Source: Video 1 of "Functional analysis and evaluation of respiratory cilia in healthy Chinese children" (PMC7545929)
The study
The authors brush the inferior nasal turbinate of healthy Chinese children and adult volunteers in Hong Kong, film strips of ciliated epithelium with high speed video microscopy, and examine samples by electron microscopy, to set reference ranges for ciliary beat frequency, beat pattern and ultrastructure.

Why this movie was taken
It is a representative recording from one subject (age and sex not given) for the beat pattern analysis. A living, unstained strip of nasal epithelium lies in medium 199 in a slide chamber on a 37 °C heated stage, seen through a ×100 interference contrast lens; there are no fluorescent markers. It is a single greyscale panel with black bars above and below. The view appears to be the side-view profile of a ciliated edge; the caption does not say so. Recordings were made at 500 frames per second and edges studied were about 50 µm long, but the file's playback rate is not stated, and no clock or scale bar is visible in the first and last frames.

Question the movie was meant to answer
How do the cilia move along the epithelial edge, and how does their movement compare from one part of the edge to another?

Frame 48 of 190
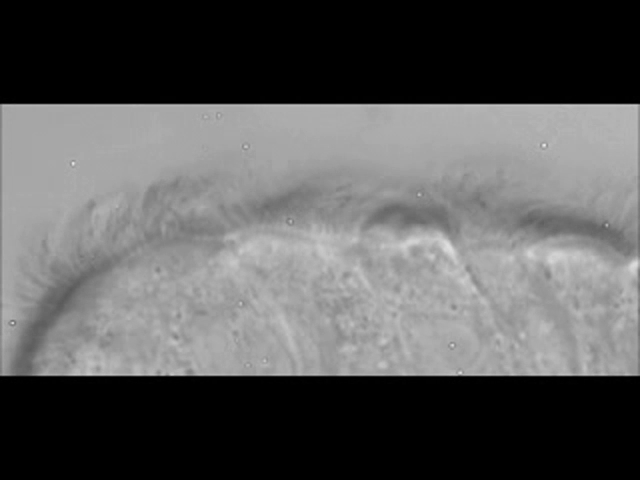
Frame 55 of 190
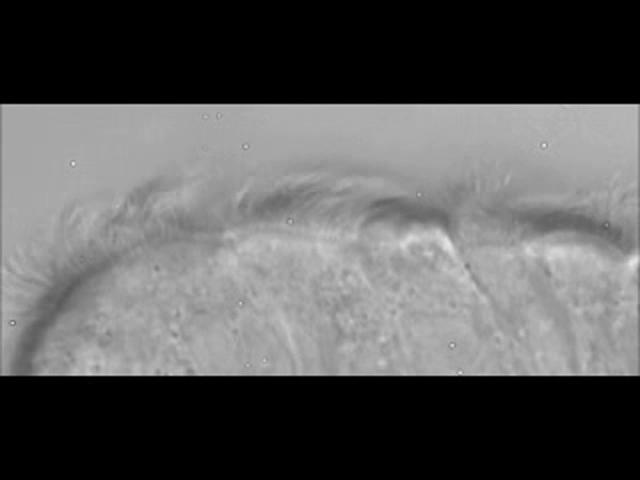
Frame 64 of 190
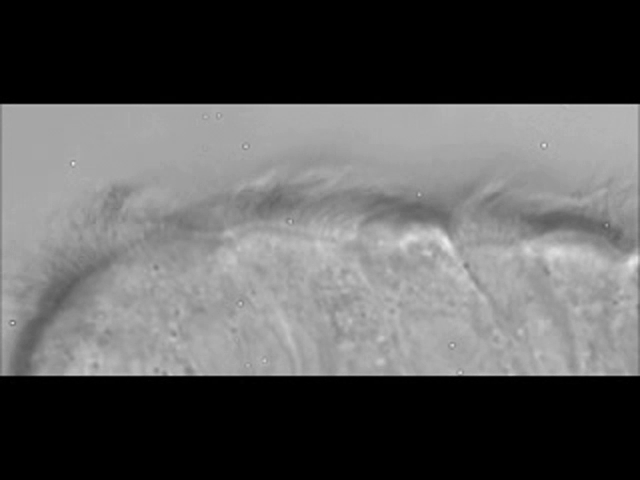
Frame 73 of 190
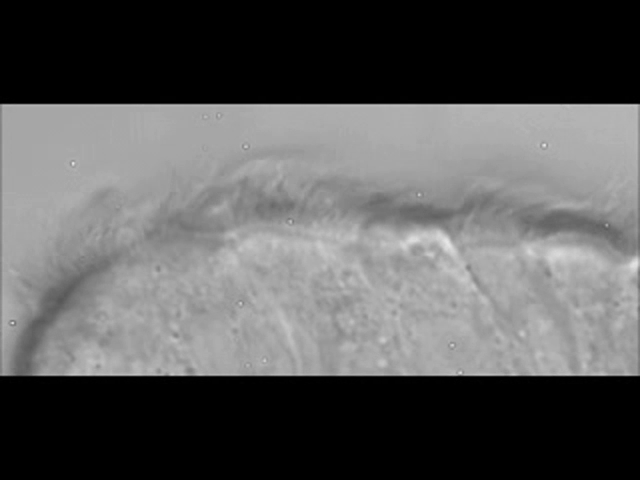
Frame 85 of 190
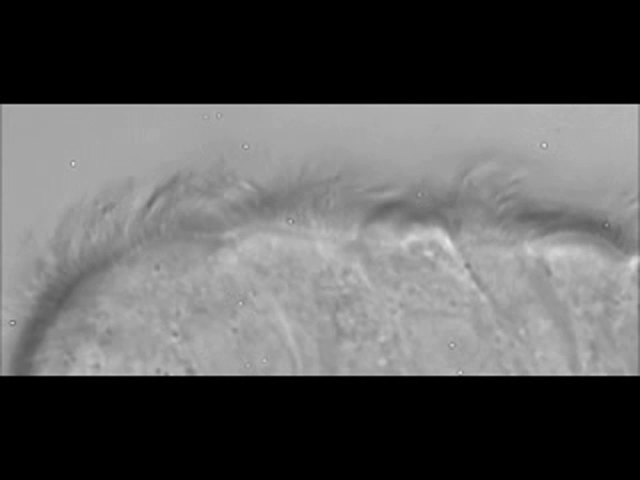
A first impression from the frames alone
The epithelium appears to rock in near step with the ciliary stroke, which could report its force direction. Seen: a dark intracellular granule below the shoulder shifts slightly along the strip, while a fixed mark in the medium stays put. By eye it lies furthest domeward near frames 48, 82, 109 and about 139-152, and furthest shoulderward near frames 64, 92, 125-130 and about 168. The later shoulderward excursions fall during or near the dome-directed swings at 85-92, 126-133 and 164-173. My earlier notes reported only the frame 92 shift. Established: a cilium pushing fluid one way exerts an opposite reaction on its anchoring cell. Inference: the rocking may be recoil from the summed strokes, which would independently support a dome-directed effective stroke. The excursion is only a small fraction of ciliary length, its spacing is irregular, and the frame 64 extreme falls well after the nearest swing, so vibration or cell deformation remains possible.

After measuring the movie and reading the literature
Nasal tissue strip rocks off-beat with visible cilia
A strip of living nasal lining really does rock back and forth under the microscope, but in this one short clip its rhythm is a little faster than most of the cilia in view and slides against the strongest-beating ones, so the rocking cannot be used to tell which way those cilia push.

When cilia push fluid, the cells that anchor them are pushed the other way. The first reader saw a dark granule in a nasal cell shift to and fro and asked whether the strip recoils from its own cilia. If so, the tissue would report the direction of the effective stroke.

The deciding control is missing: no movie shows a strip with all cilia stopped, and nothing in view is fixed to the glass. What follows concerns one strip and about five cycles.

The movement is there. All nine tracked features move together, about 4 px sideways and 5-7 px vertically, while five of six isolated specks stay fixed. In x, 90 of 90 patches agree; the vertical swing grows from left to right and the right side leads by about a frame, so the strip tilts slightly. The reader's turning points are accurate. The specks recur in other movies and probably sit in the camera or optics; they cannot rule out stage motion.

A steady link to the stroke does not hold. The tissue rocks every 34 frames; 9 of 11 ciliary zones peak at 39-43. On the shoulder, cilia and tissue move together in the first quarter (r=+0.89) and against each other in the third (-0.90). On the dome the relation runs from -0.95 to +0.61. Four of ten zones reverse in this way in raw and stabilised frames. The reader matched later cycles, where the phase suited recoil. No zone beats surrogates, while four of nine neighbouring ciliary pairs do.

Some measurements point the other way. Six zones do not reverse cleanly, one keeps a steady sign at a 9-frame lag, and in Video 5 the tissue period (41) matches the apical cilia (40-42). The summed flow fits recoil in the first half (-0.94, -0.91) but not later. Part of such agreement is false: subtracting tissue motion makes even empty background appear to recoil (r=-0.92), an effect absent from raw frames.

What drives the rocking is untested. Plain stage shaking fits poorly, given the tilt here and the dome swinging twice as far as the base in Video 2. A faster ciliary patch near the right edge is possible, on weak evidence.

The source paper does not mention the motion in the parts read, and none of its four figures shows it. Elsewhere it is a recognised nuisance: quasi-periodic motion of excised nasal cells, removed by stabilisation. This is real, ordinary sample motion, and it does not provide a readout of stroke direction.

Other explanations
1. Recoil from the visible strokes (the reader's reading). For: similar frequency; the summed flow in stabilised frames is anti-correlated with tissue velocity in the first half (-0.94, -0.91); consistent sign in zones 180-230 and 400-450; similar periods in Video 5 and on part of Video 2. Against: the sum falls to 0.01 and 0.01 later; reversal in 4 of 10 zones. Also, stabilisation itself creates false recoil: cell-free background reads r=-0.92 and -0.72 in stabilised frames and -0.15 and 0.05 in raw frames, so weak negative correlations in stabilised frames are not evidence. About 15%; a changing mix of visible and hidden cilia could rescue it.
2. Stage or camera vibration. For: near-uniform x translation; about 31 and 34 frames in Videos 2 and 1; sensor-fixed marks cannot exclude it. Against: y gradient and lead here; in Video 2 x rms is 0.94 px at the dome and 0.47 px low down, with y poorly correlated between parts; 41 frames in Video 5; anti-vibration table. About 20%.
3. Fluid flow or drift of the suspended strip. Slow y drift is present; debris in Video 2 drifts independently, though it tracked poorly. Possible contributor.
4. Tracking pulled by cilia or compression. Rejected: 90 of 90 patches agree in x.
5. Active contraction. Unlikely: nearly rigid motion over the field.

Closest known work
Nearest: PMC11354199 (opened, passages). It states that Schneiter et al. (Cilialyzer) showed a freshly excised group of nasal epithelial cells with a superposed quasi-periodic motion that distorts the CBF spectrum and is removed by image stabilisation. Same sample type and kind of motion. Left over here: only the phase comparison with local cilia in one clip, not given in the passages read. Schneiter et al. itself was not opened.
PMC4518898 (opened): removes sensor pattern and stabilises nasal-brushing movies with rigid transforms, naming vibrations as an artefact. No phase analysis.
PMC5364668 (opened, passages): healthy nasal spheroids spun by their own cilia, so cilia can move a whole cluster. Free rotation, not rocking of a held strip.

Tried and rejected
Locking in zone 180-230 (R=0.89, flow period 34) was not accepted because intensity there peaks at 41, flow extremes are irregular and surrogates match it (p 0.34); its steady sign at lag 9 stays as counter-evidence. Phase slips of 0.8-1.0 cycle on the right stretch and the five-to-four count of extremes are no longer relied on: flow in weak zones changes sign between raw and stabilised frames. The right-edge 34-frame peak is suggestive only after background controls. Not usable: my mark boxes in Videos 2 and 5, tissue in Videos 3 and 4, debris in Video 2 as a stage reference, half-clip periods.

